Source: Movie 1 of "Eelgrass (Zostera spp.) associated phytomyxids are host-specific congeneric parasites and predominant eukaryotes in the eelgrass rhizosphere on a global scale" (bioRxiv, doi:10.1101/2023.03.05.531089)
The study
The authors examine phytomyxids (Rhizaria), obligate intracellular parasites, in several eelgrass species, using light and electron microscopy, rRNA gene sequencing and amplicon data. Phytomyxids in eelgrass root hairs form galls that release swimming cells called secondary zoospores, described as biflagellate in earlier work.

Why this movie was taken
It is part of the basic description of living secondary zoospores. Root pieces were kept in sterile seawater in the dark at 20 °C for 24 h, and released zoospores were viewed by light microscopy at 400-1000x. No fluorescent marker or stain is mentioned for this step; the bright halo suggests phase contrast, but this is not stated. Single panel, no printed labels, clock or scale bar; frame interval not given. The caption says only "Movie 1". The host is not named: probably Zostera marina, possibly Zostera japonica. The small dark rods and specks in the field are not identified by the paper.

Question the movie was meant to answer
What do the body and flagella of a live zoospore look like, and how do they behave over time?

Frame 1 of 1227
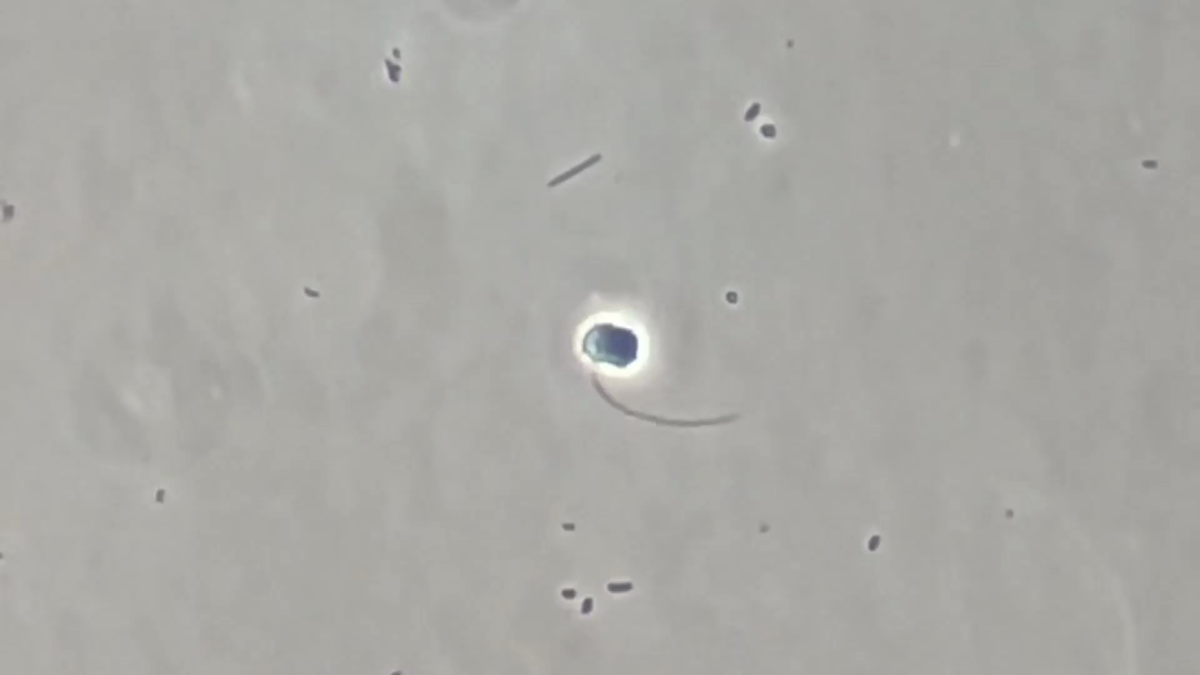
The cell is a phytomyxid secondary zoospore, the free-swimming stage of a parasite that otherwise lives inside eelgrass cells. Galls in the root hairs release these wall-less cells, which probably carry the infection to new host tissue. In related phytomyxids, zoospores have two flagella of unequal length (PMC5673062), and those of the potato parasite Spongospora swim in helices (PMC8921600). Dynein motors slide the microtubule doublets of each axoneme, bending it into waves that push the cell through water. The zoospore does not feed, as far as is known, so stored reserves probably limit how long it can search. The movie asks how many flagella a living cell shows and how they move.

Here the zoospore has a compact, slightly oblong body, denser at one end, with lighter cytoplasm toward the end where the flagellum emerges. One long flagellum, roughly three times the body length, extends in a single smooth arc, with no short-wavelength bends along it. It could be between beats or held still; one frame cannot say. A second flagellum is not clearly resolved. A faint projection on the opposite side might be one, but the bright halo around the body could hide a short flagellum. The small rods and specks nearby are probably bacteria.

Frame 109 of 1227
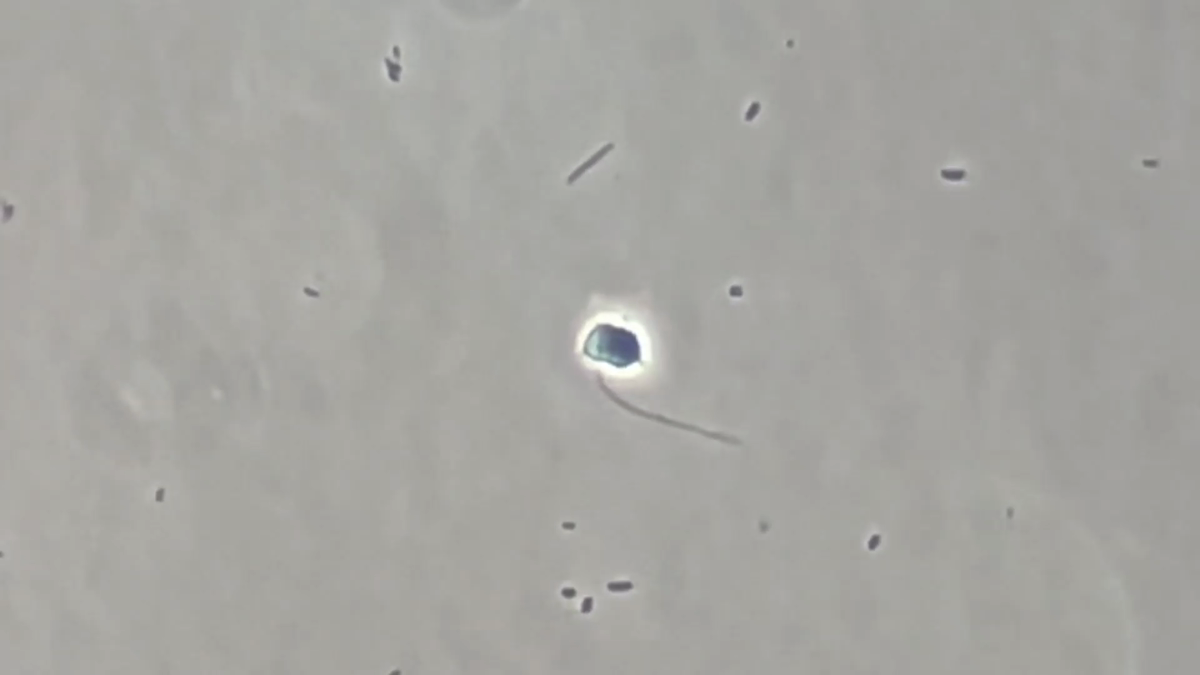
The zoospore is not swimming. Its body keeps its place and orientation while the long flagellum slowly opens from a hooked arc into a straighter line, swinging away from the body. Most of this happens early; afterwards the flagellum nearly holds its shape, with the bend near its base tightening slightly by the end. It stays sharply outlined and shows no train of travelling waves, so dynein activity is probably low or poorly coordinated along the axoneme. Elastic recoil of the microtubules, or drag from moving fluid, could also straighten it, although brief beats between the sampled moments cannot be excluded. The cell may be resting or stuck to the glass, since nearby bacteria-sized particles do shift and one leaves its neighbour.

The body becomes more angular, with a small point at a corner of the denser end. A wall-less cell can deform this way, but slight rolling or a focus change could look similar. A second flagellum remains unresolved.

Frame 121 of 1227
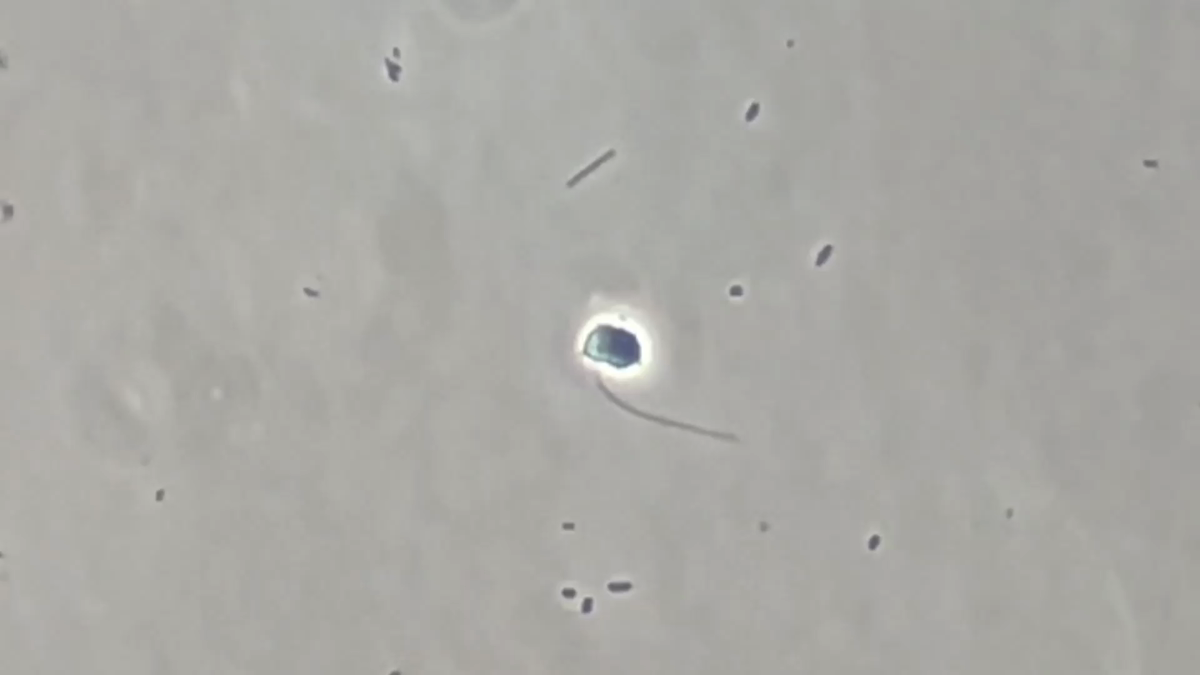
The zoospore remains at rest. Its body holds position and orientation, and its long flagellum keeps the same open curve, with the outer half flexing by only about the flagellum's own width. A faint extra bend appears midway and flattens again, but it does not travel to the tip. That is too small to drive swimming, and it could come from weak, local dynein activity or passive thermal bending.

The larger movement belongs to a small, slightly curved rod, probably a bacterium. It covers two to three zoospore body lengths toward the cell, slowing as it goes, and its long axis turns with its curving path. This alignment suggests active swimming, probably by rotary flagella too thin to see here, although local flow is not excluded. Most neighbouring particles stay put, which gives no sign of a general current but cannot rule one out if they are stuck to the glass. The rod has not touched the zoospore, and the zoospore shows no response to it. A second zoospore flagellum is still not resolved.

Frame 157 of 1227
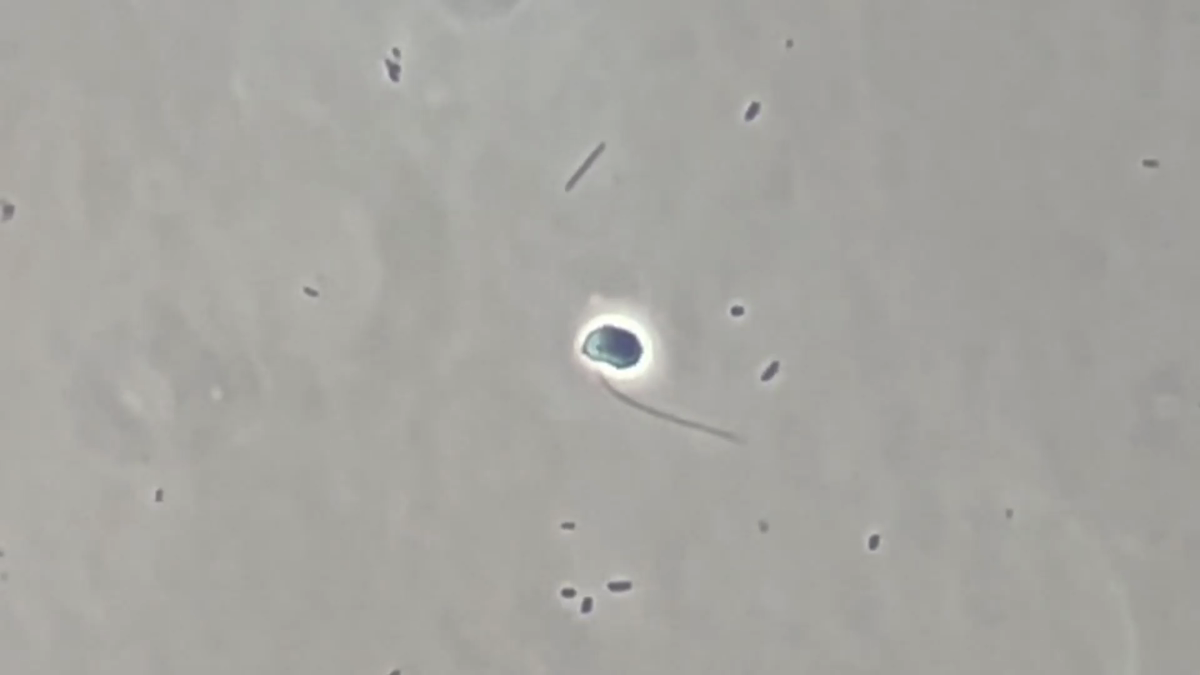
The zoospore still does not swim, but its long flagellum makes one slow, shallow swing. The outer half moves away from the body, straightening the basal curve, then returns most of the way. The tip shifts by roughly a third of a body length, and no wave runs along the shaft. Weak dynein activity could do this, as could slow tilting or thermal bending of a passive axoneme. The denser end also looks rounder, though focus could explain that.

The neighbouring bacterium ends its approach by reversing sharply: it backs off almost along the line it came in on, then swims most of a circle at fairly steady speed, first away from the zoospore, then back past the flagellar tip, its body turning with its path. A reversal followed by a long curve fits a swimming bacterium that switches its flagellar rotation, as many marine bacteria do, and simple flow would not explain it. In other flagellated bacteria, counter-rotation of body and flagella near glass bends the path into circles, probably the case here. The zoospore's flagellum swings out while the bacterium is still distant, so contact did not trigger it.

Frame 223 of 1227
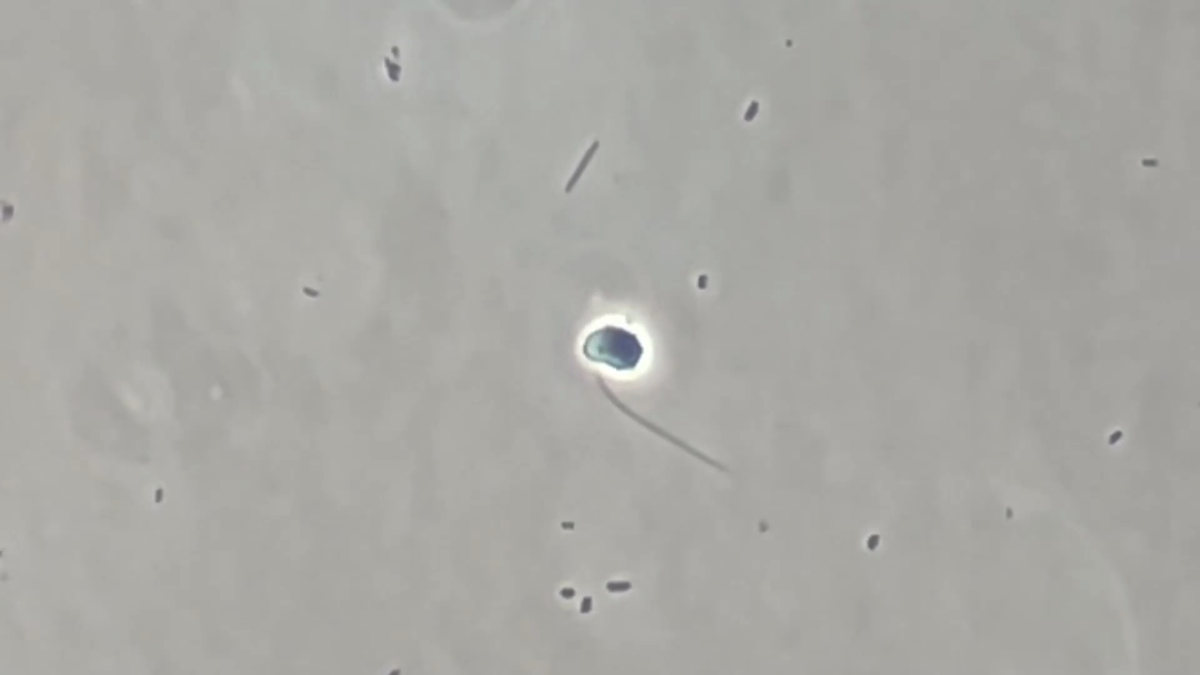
The zoospore keeps its body in place while its long flagellum makes another slow sweep, larger than the last. The flagellum first straightens slightly, then its outer half swings back steadily and the curve near its base tightens, carrying the tip roughly two-thirds of a body length. With no wave running to the tip, this fits weak bending concentrated near the base, though passive tilting could contribute.

The circling bacterium passes beneath the flagellum and returns to its tip just before the main swing. Contact could have nudged it, but the bending continues after the bacterium leaves, and the earlier swing needed no contact. A nearby long rod pivots about one end and partly returns, suggesting a tethered cell jostled by thermal motion or fluid.

The body again looks angular, with a clearer notch near the flagellar base. A tiny speck appears at its opposite edge, perhaps a bacterium, particle or cell projection; it does not establish a second flagellum.

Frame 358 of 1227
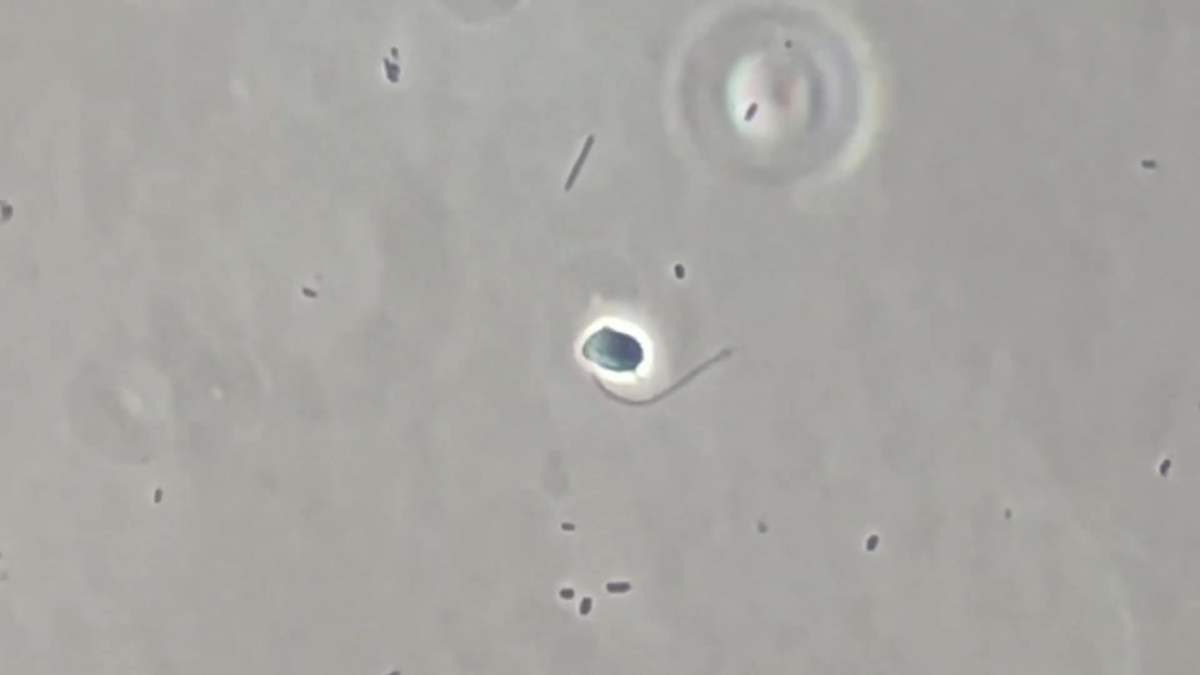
The zoospore's long flagellum now beats, the strongest sign so far that its axoneme is driven by dynein rather than only recoiling or jiggling. A first quick closure toward the denser end carries the tip about one body length and then releases. A much larger stroke follows at once. The basal half swings in against the body first while the outer half still lags, so the flagellum is briefly S-shaped. The bend then passes outward until the whole shaft wraps around the denser end, having carried its tip nearly three body lengths within about fifteen frames. The flagellum then reopens more slowly, leaving a bend in the basal half and a straighter outer half. Thermal motion is an unlikely cause of a sweep this large and fast. The base-to-outer order fits a single propagating bend, though the outer half could simply trail against drag. No second wave follows and the body stays put, so this looks like an isolated beat by a cell probably held to the glass. At its peak the tip comes close to a small rod that barely moves.

The body's outline shifts again, and a tiny pale spike crosses the halo at the denser end. It could be a membrane projection or a short flagellum, and one view cannot decide. A large out-of-focus object appears nearby, possibly another zoospore at a different depth.

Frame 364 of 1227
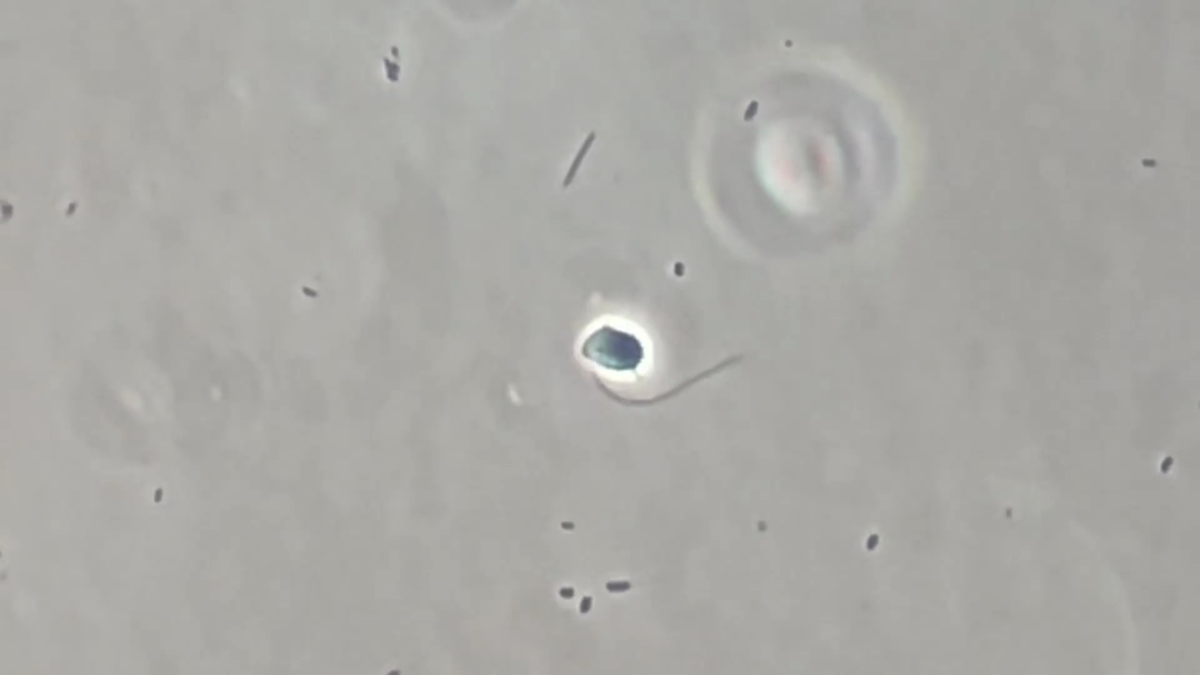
The zoospore's flagellum is finishing its recovery from the large stroke. The outer half opens a little farther from the body, carrying the tip about a quarter of a body length, mostly at the start; then it nearly holds still while the basal curve persists. Dynein drive has probably dropped again, with elastic recoil against drag completing the opening, although weak active bending could look the same. The body stays in place, and the pale spike at its denser end remains. That makes a chance passing particle less likely, but still does not identify a second flagellum.

The out-of-focus object travels about one and a half zoospore body lengths at a fairly steady pace, while small rods, even the one beside its path, barely move. It is probably a cell swimming at another depth, perhaps a second zoospore. Drift in that layer remains possible, since the rods may be stuck to the glass and no flagellum is visible on it.

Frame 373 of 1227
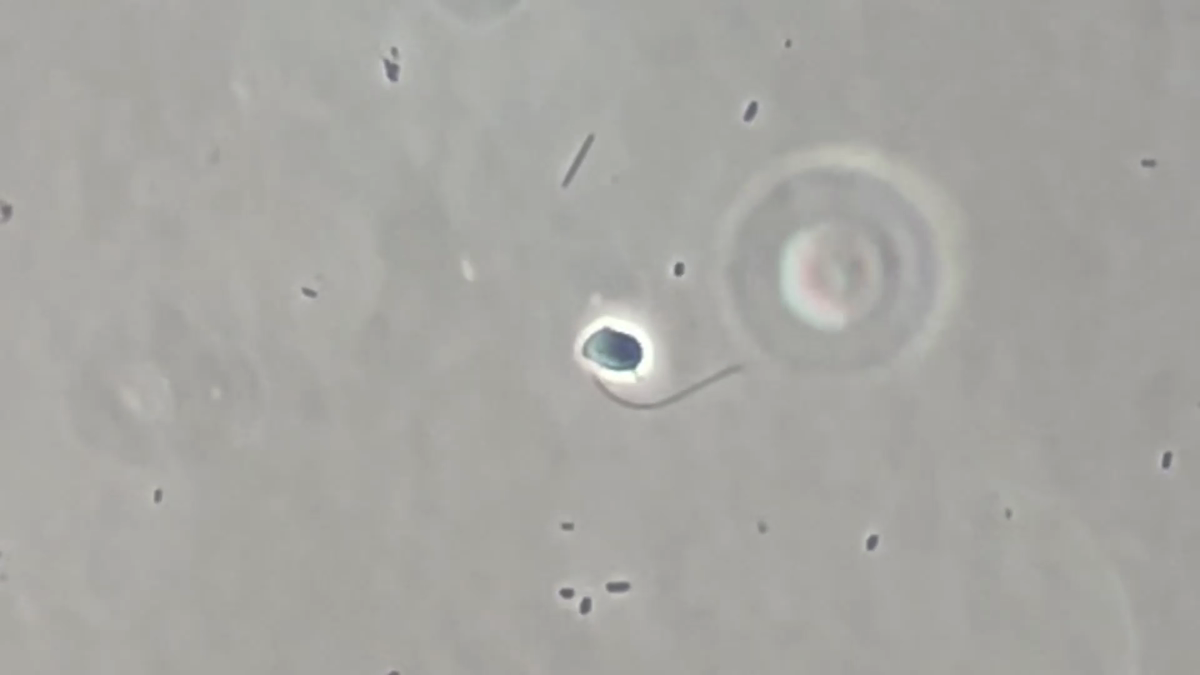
The second, out-of-focus cell is swimming past while the focused zoospore rests. It covers about two zoospore body lengths at a nearly steady pace, and its blurred interior changes orientation as its rings widen slightly, so it is probably rolling or turning as it moves farther from the focal plane. A small bright particle, probably a defocused bacterium, travels as far in nearly the opposite direction, while a small rod follows its own bent course and fades from focus. These separate paths weaken the earlier idea of simple drift and favour active swimming, although flow that differs with depth could still contribute.

The zoospore's body stays put. Its flagellum keeps the same curve, and its outer part opens by only about a fifth of a body length, without a travelling wave. This could be the last slow relaxation after the large stroke, or a slight push from water displaced by the passing cell. The pale spike persists, so it is probably attached to the zoospore, but its identity remains open.

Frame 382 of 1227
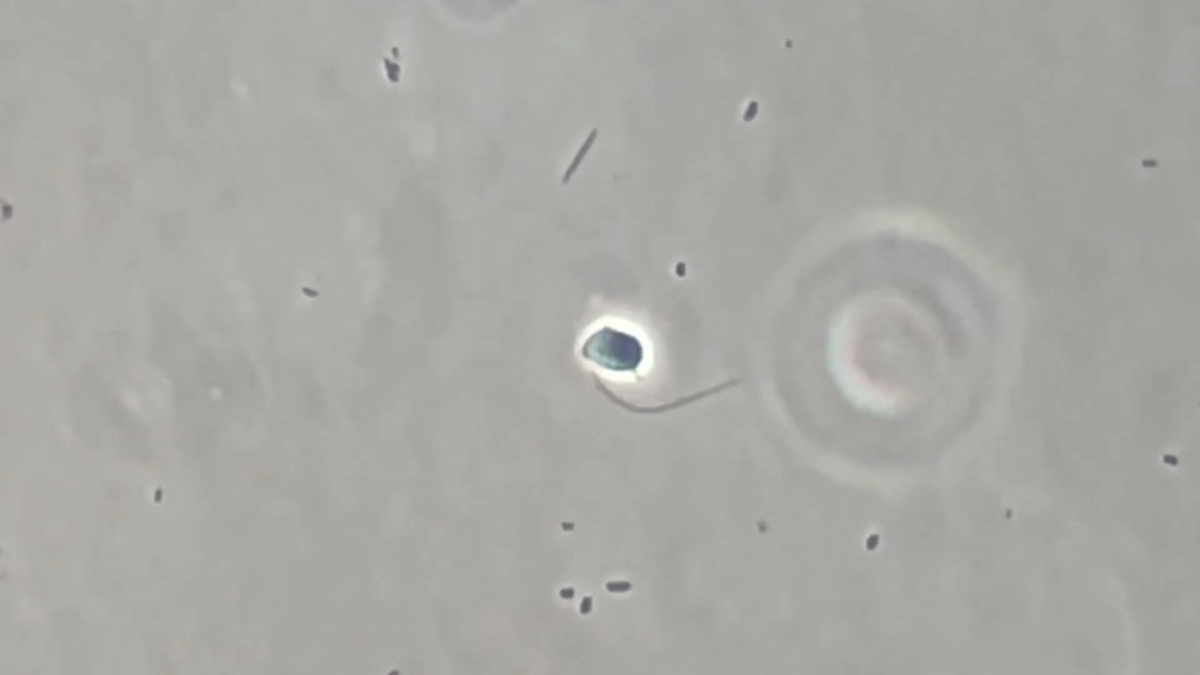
The second cell keeps swimming past on a bent path. It covers about one and a half zoospore body lengths, faster at first, then slows and veers farther from the resting zoospore. Its rings widen, so some of its motion is probably carrying it farther out of the focal plane. The small bright particle also fades as it travels the opposite way. These changes favour a self-propelled cell, although no flagellum is visible and its identity is still a guess.

The resting zoospore's flagellum opens by another quarter of a body length, without a travelling wave. At mid-shaft it turns outward by about five degrees, a little less than just before, so it stays on the slowing curve it has followed since the stroke peaked. That fits elastic recoil against drag with little dynein drive. The opening does not speed up as the second cell passes nearest, so water dragged along by that cell is not needed to explain it. A distant small rod pivots almost in place, probably a loosely held bacterium. The pale spike stays on the body.

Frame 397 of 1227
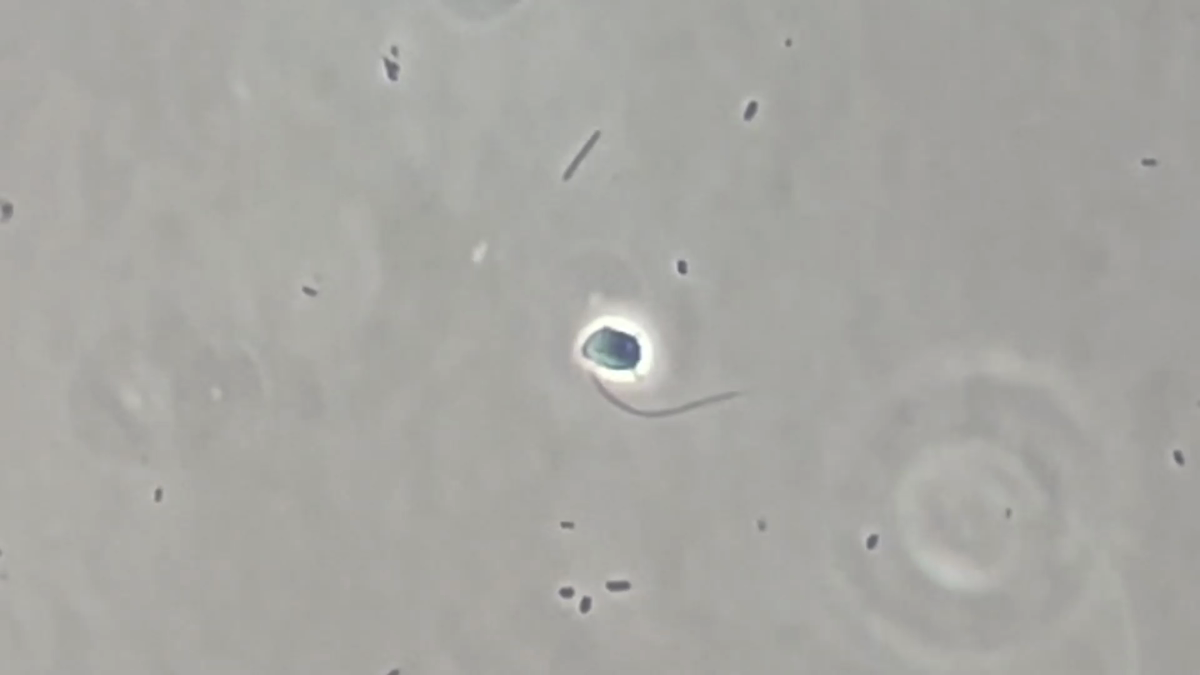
The second cell keeps swimming away from the resting zoospore, at an uneven but sustained pace, and covers about three and a half zoospore body lengths. Its rings spread and fade sharply, so it is probably moving deeper or shallower as well as sideways, and its slowing earlier was not a stop. Its interior pattern shifts, which fits rolling, but the defocus hides any flagellum. A small bright particle, probably an out-of-focus bacterium, moves toward the focused zoospore and then turns back sharply near the end. Many marine bacteria reverse by switching flagellar rotation, and simple flow would not easily explain this turn.

The zoospore's body stays put while its flagellum opens by another quarter of a body length, more slowly than before and with no travelling wave. This continues the long, slowing recoil that followed the large stroke. Its pace does not track the neighbour, which leaves no faster than it came, though weak dynein bending cannot be excluded. The pale spike persists on the body, fainter now, perhaps from focus.

